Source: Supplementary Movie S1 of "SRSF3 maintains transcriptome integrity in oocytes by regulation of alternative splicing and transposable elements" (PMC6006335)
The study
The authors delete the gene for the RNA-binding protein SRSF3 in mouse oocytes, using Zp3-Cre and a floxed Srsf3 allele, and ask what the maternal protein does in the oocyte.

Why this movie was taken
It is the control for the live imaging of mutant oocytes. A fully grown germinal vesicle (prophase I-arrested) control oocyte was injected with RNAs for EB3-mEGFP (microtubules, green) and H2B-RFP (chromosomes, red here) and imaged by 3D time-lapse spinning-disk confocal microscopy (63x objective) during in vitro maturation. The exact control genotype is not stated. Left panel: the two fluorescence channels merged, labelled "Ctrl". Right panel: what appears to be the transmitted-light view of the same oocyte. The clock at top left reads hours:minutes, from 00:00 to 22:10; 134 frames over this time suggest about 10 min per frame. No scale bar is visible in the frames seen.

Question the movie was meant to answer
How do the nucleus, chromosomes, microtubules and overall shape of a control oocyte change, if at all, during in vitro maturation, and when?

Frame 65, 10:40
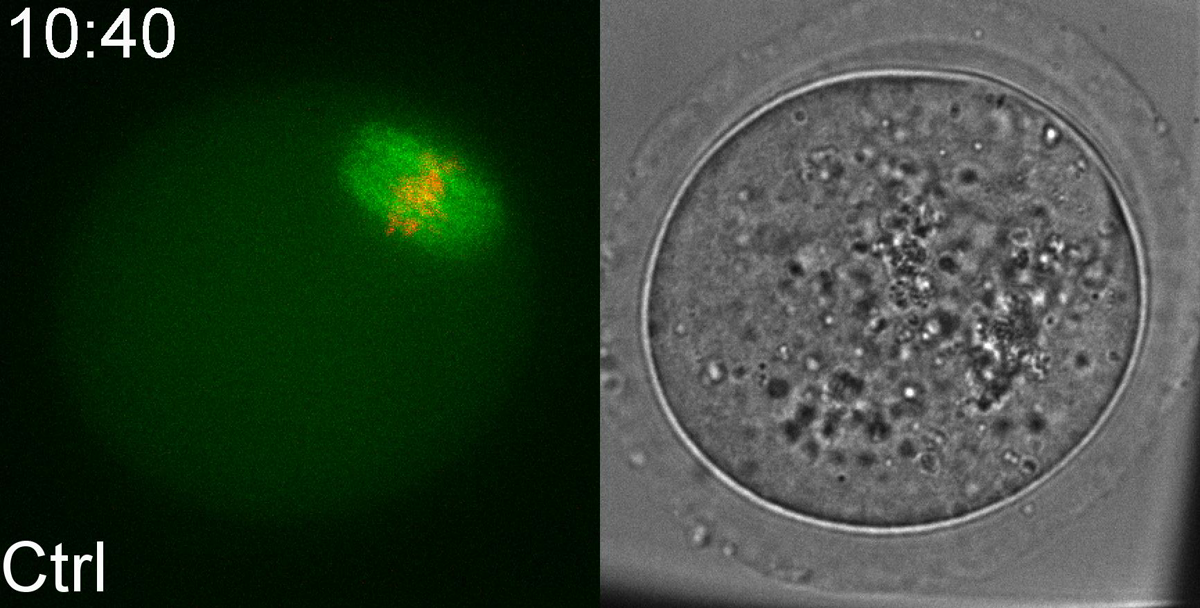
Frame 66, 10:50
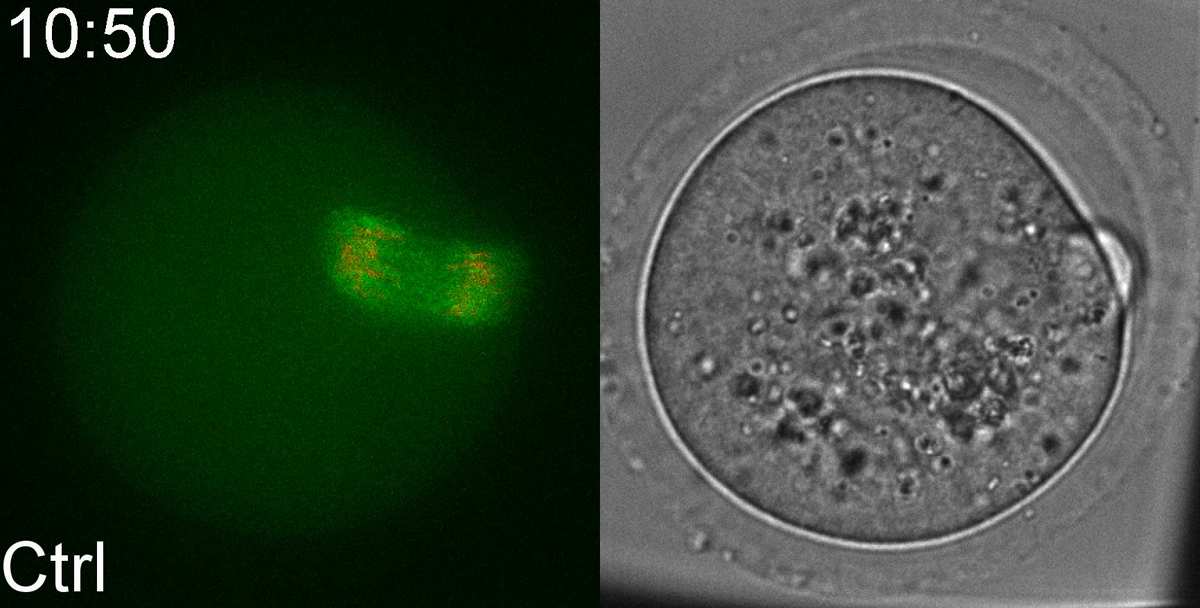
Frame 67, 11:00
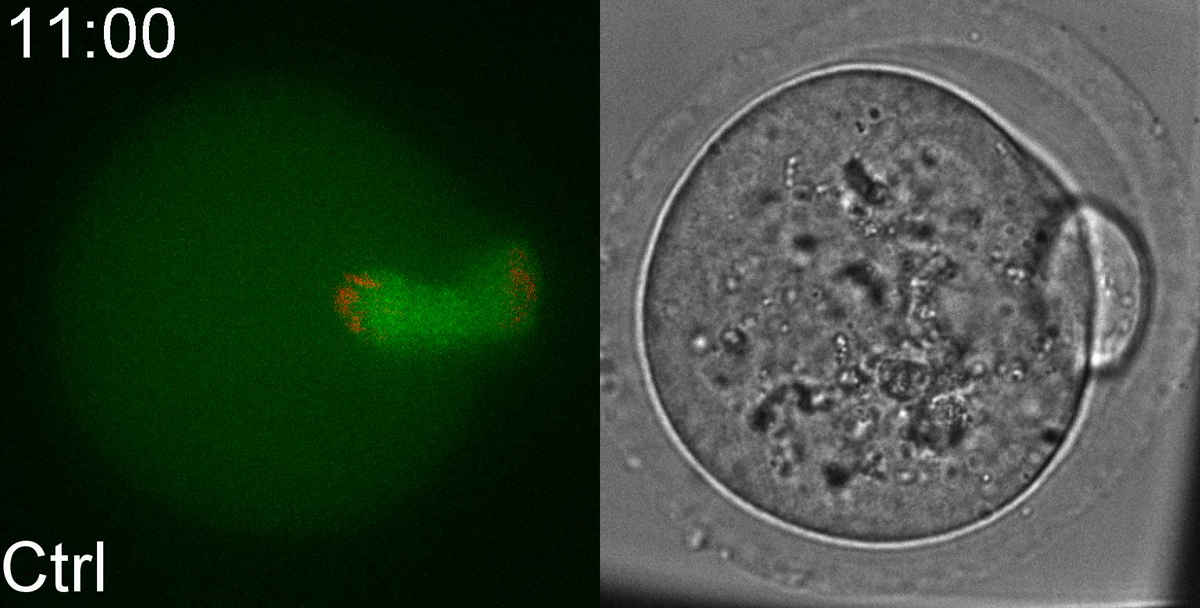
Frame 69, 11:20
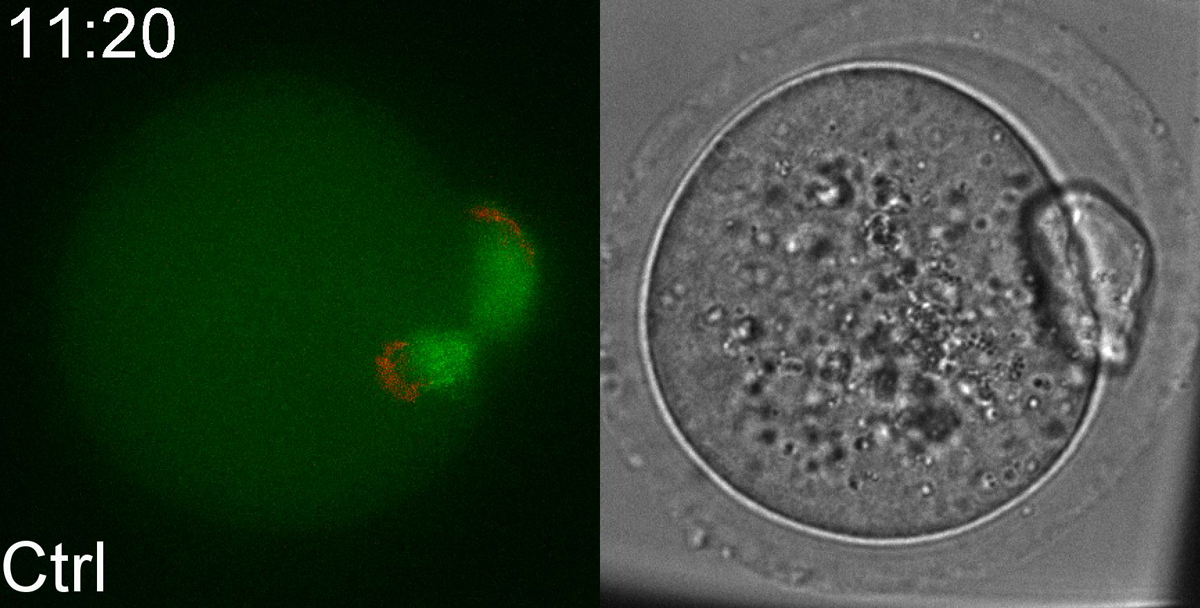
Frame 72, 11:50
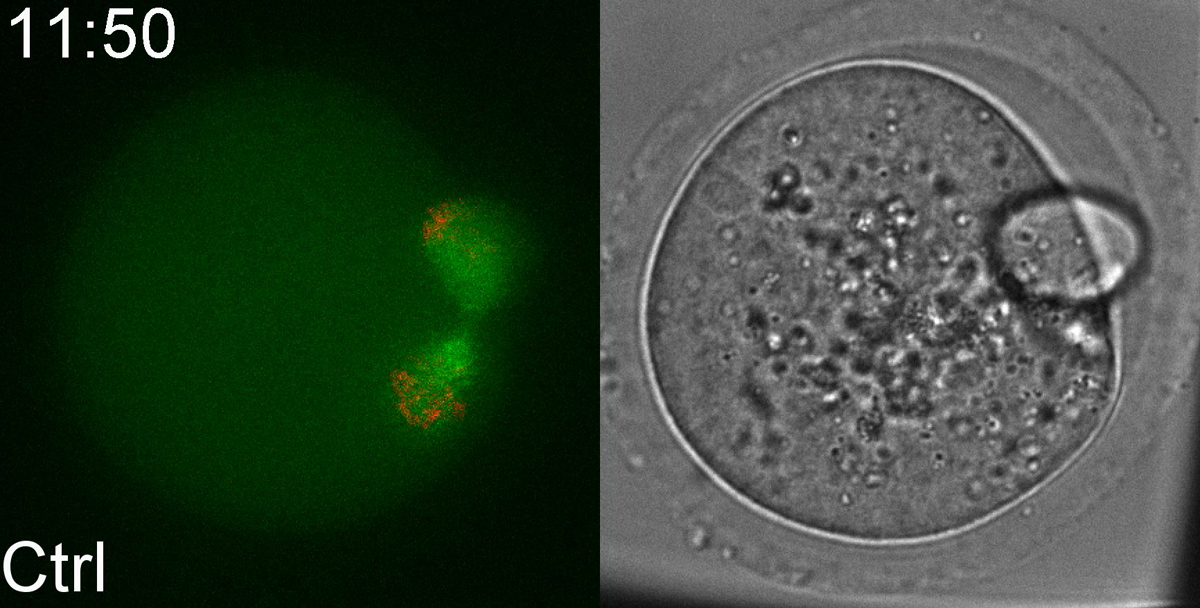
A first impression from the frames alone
The spindle turns from parallel to almost perpendicular, and moves around the cell, only as the homologs separate. Seen: for about three hours the spindle lies nearly parallel to the surface and close to it. Within one 10-minute step it becomes steeply oblique, moves about 25° around the cell and already holds two separated chromosome sets. By 11:00 it is almost perpendicular and one set is in a bulge. Textbook meiosis I is usually drawn with a spindle that migrates pole-first and is already perpendicular before anaphase. Inference: the turn may be a consequence of anaphase, with one chromosome set winning the cortex as symmetry breaks, or with actin pushing after CDK1 inactivation. Known: rotation of this kind is established for meiosis II, so a similar event in meiosis I would matter for how the polar body set is chosen. A parallel start could also be particular to this cell.

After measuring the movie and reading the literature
Dividing egg's spindle turns as chromosomes separate
In one normal mouse egg, the chromosome-separating spindle lay flat under the egg surface for about five hours and swung end-on within 20 minutes as the chromosomes came apart, a behaviour close to one already described for first divisions in which the spindle starts out side-on.

This rests on one cell, the only first-division anaphase in the paper's three movies, seen in projection. Cause and repeatability are untested: there is no z-stack, no actin, myosin or CDK1 probe, and neither mutant reaches anaphase.

Within those limits the turn is real. From 07:30 to 10:30 the meiosis I spindle lies side-on beneath the surface, its axis 86 ± 2.5° from the cell radius with no step above 6°. It is 79° at 10:40, 34° at 10:50 and 7° at 11:00. The line joining the two chromosome sets gives 32° and then 1°. The sets first appear apart at 10:50.

Several measurements narrow the first reader's wording. The parallel posture lasts about five hours, not three. Travel around the cell is not confined to anaphase: the spindle had already moved 60-70° around the periphery. At 10:40, with a single plate still visible, it had begun to shift by about 9° and tilt by about 10°, so motion may slightly precede visible separation. The perpendicular pose is brief; by 11:40 the line between the sets is tangential again (88°).

Rolling in the image plane does not explain it: the centre moved clockwise while the axis turned anticlockwise, and the zona rotated only -0.2°. Slip of cytoplasm inside the zona could not be tested. Depth is the main weakness. The metaphase spindle was probably at least 67° from the radius in 3D, but the late pose may be considerably less upright than it looks.

Between 10:40 and 10:50 the outline above the spindle falls by 56 pixels beside a new bulge. Up to about 20 pixels may be cell shift, because the centroid moved too. One-sided indentation plus cortical capture of one set would turn the spindle; that is inference. That one set wins the cortex is compatible, not demonstrated.

The source paper states relocation and extrusion as the normal course. Fig. 1, the only figure of this live imaging, and the supplement text give no orientation.

The route is in print. PMC6168559 describes untreated meiosis I spindles, cortical and non-perpendicular at anaphase onset, furrowing only at the near surface and dividing asymmetrically when one pole anchors afterwards (n = 13); its introduction notes a disputed 90° rotation in earlier work. Anaphase II rotation is established. What remains new is one angle trace, of modest interest.

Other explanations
1. In-plane roll of the whole egg. Against: cannot change tilt to the radius; azimuth turned about 29° clockwise while the axis turned about 16° anticlockwise; zona rotation -0.2°. Not tested: slip of cytoplasm inside the zona (granule correlation failed, real pairs at or below 0.2, though a synthetic 20° turn was recovered). About 2% as sole cause.
2. Roll out of the plane, or spindle already oblique in depth. Against: if metaphase length was at most 211 px (the frame-66 span) and its centre within 0.8 R, 3D tilt was at least about 67°. Moderate obliquity is not excluded. About 10% that it was meaningfully oblique.
3. Late perpendicularity exaggerated by projection. For: depending on depth and length, true 3D tilt at frame 67 could be anywhere up to 17-89° in the cases computed (24-73° for a 184-px set separation). Against: at 66-67 one set is in a profile-view bulge and the other inside. About 20% that the extent is overstated.
4. Shape change: the cell rounds up, so the local surface direction changes. For: outline and centroid shift at 65-66. Against: the pole line itself turns, and the poles go to radii of about 36 and 202 px by frame 67. Contributes, does not suffice.
5. Formin/F-actin push after CDK1 loss (PMC6168559). Compatible and not separable here.

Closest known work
Nearest, opened: PMC6168559, mouse MI, live. Most oocytes start anaphase perpendicular, but a non-perpendicular class (>10°) lies close to the cortex (midzone 7.1 µm, n = 14), furrows early on the near side, and divides asymmetrically if one pole anchors after anaphase onset (n = 13, Fig. 8f). Its introduction also says some findings suggest an MI spindle parallel to the cortex that rotates 90° after anaphase (its ref. 16, Elbaz 2010, which I could not open) and calls this disputed. Same: division, side-on start, near-side cortex change, outcome. Left as new: only an angle-versus-time trace for one nearly 90° case; I did not view that paper's figure or movie.
PMC8448345 (opened): anaphase II rotation by RhoA furrow ingression plus Ran/Cdc42 attraction. Similar geometry, other division.
PMC3179692 (opened): unilateral furrow and cap protrusion rotate the MII spindle. Similar geometry, other division.
PMC7341875 (opened): MI post-anaphase migration; analysed only horizontal spindles that kept the same orientation throughout, so turning cells would be left out.
PMC3690527 (opened): Cdc42-GTP cap over segregated homologs in MI; no MI rotation in the passages read.
PMC6063951 (abstract only): bivalents, not the spindle, rotate in prometaphase I.

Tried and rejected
- Granule rotation correlation to test for cytoplasmic roll: uninformative, granules reshuffle within one frame.
- Single-patch 13-px debris shift at 65-66 suggested a jump; ten patches show a small shift and no net rotation.
- 'Moves around the cell only at anaphase': rejected by earlier 60-70° azimuth travel.
- Full outline fall of 56 px as pure indentation: reduced, since the cell also shifted and rounded.
- Blob-ellipse tilt after frame 72 not used, the green mask splits in two.
- Mutant movies as comparison: no anaphase.
- Tests that could not be run: 3D pole tracks, finer time steps, actin/myosin probes, other control oocytes.

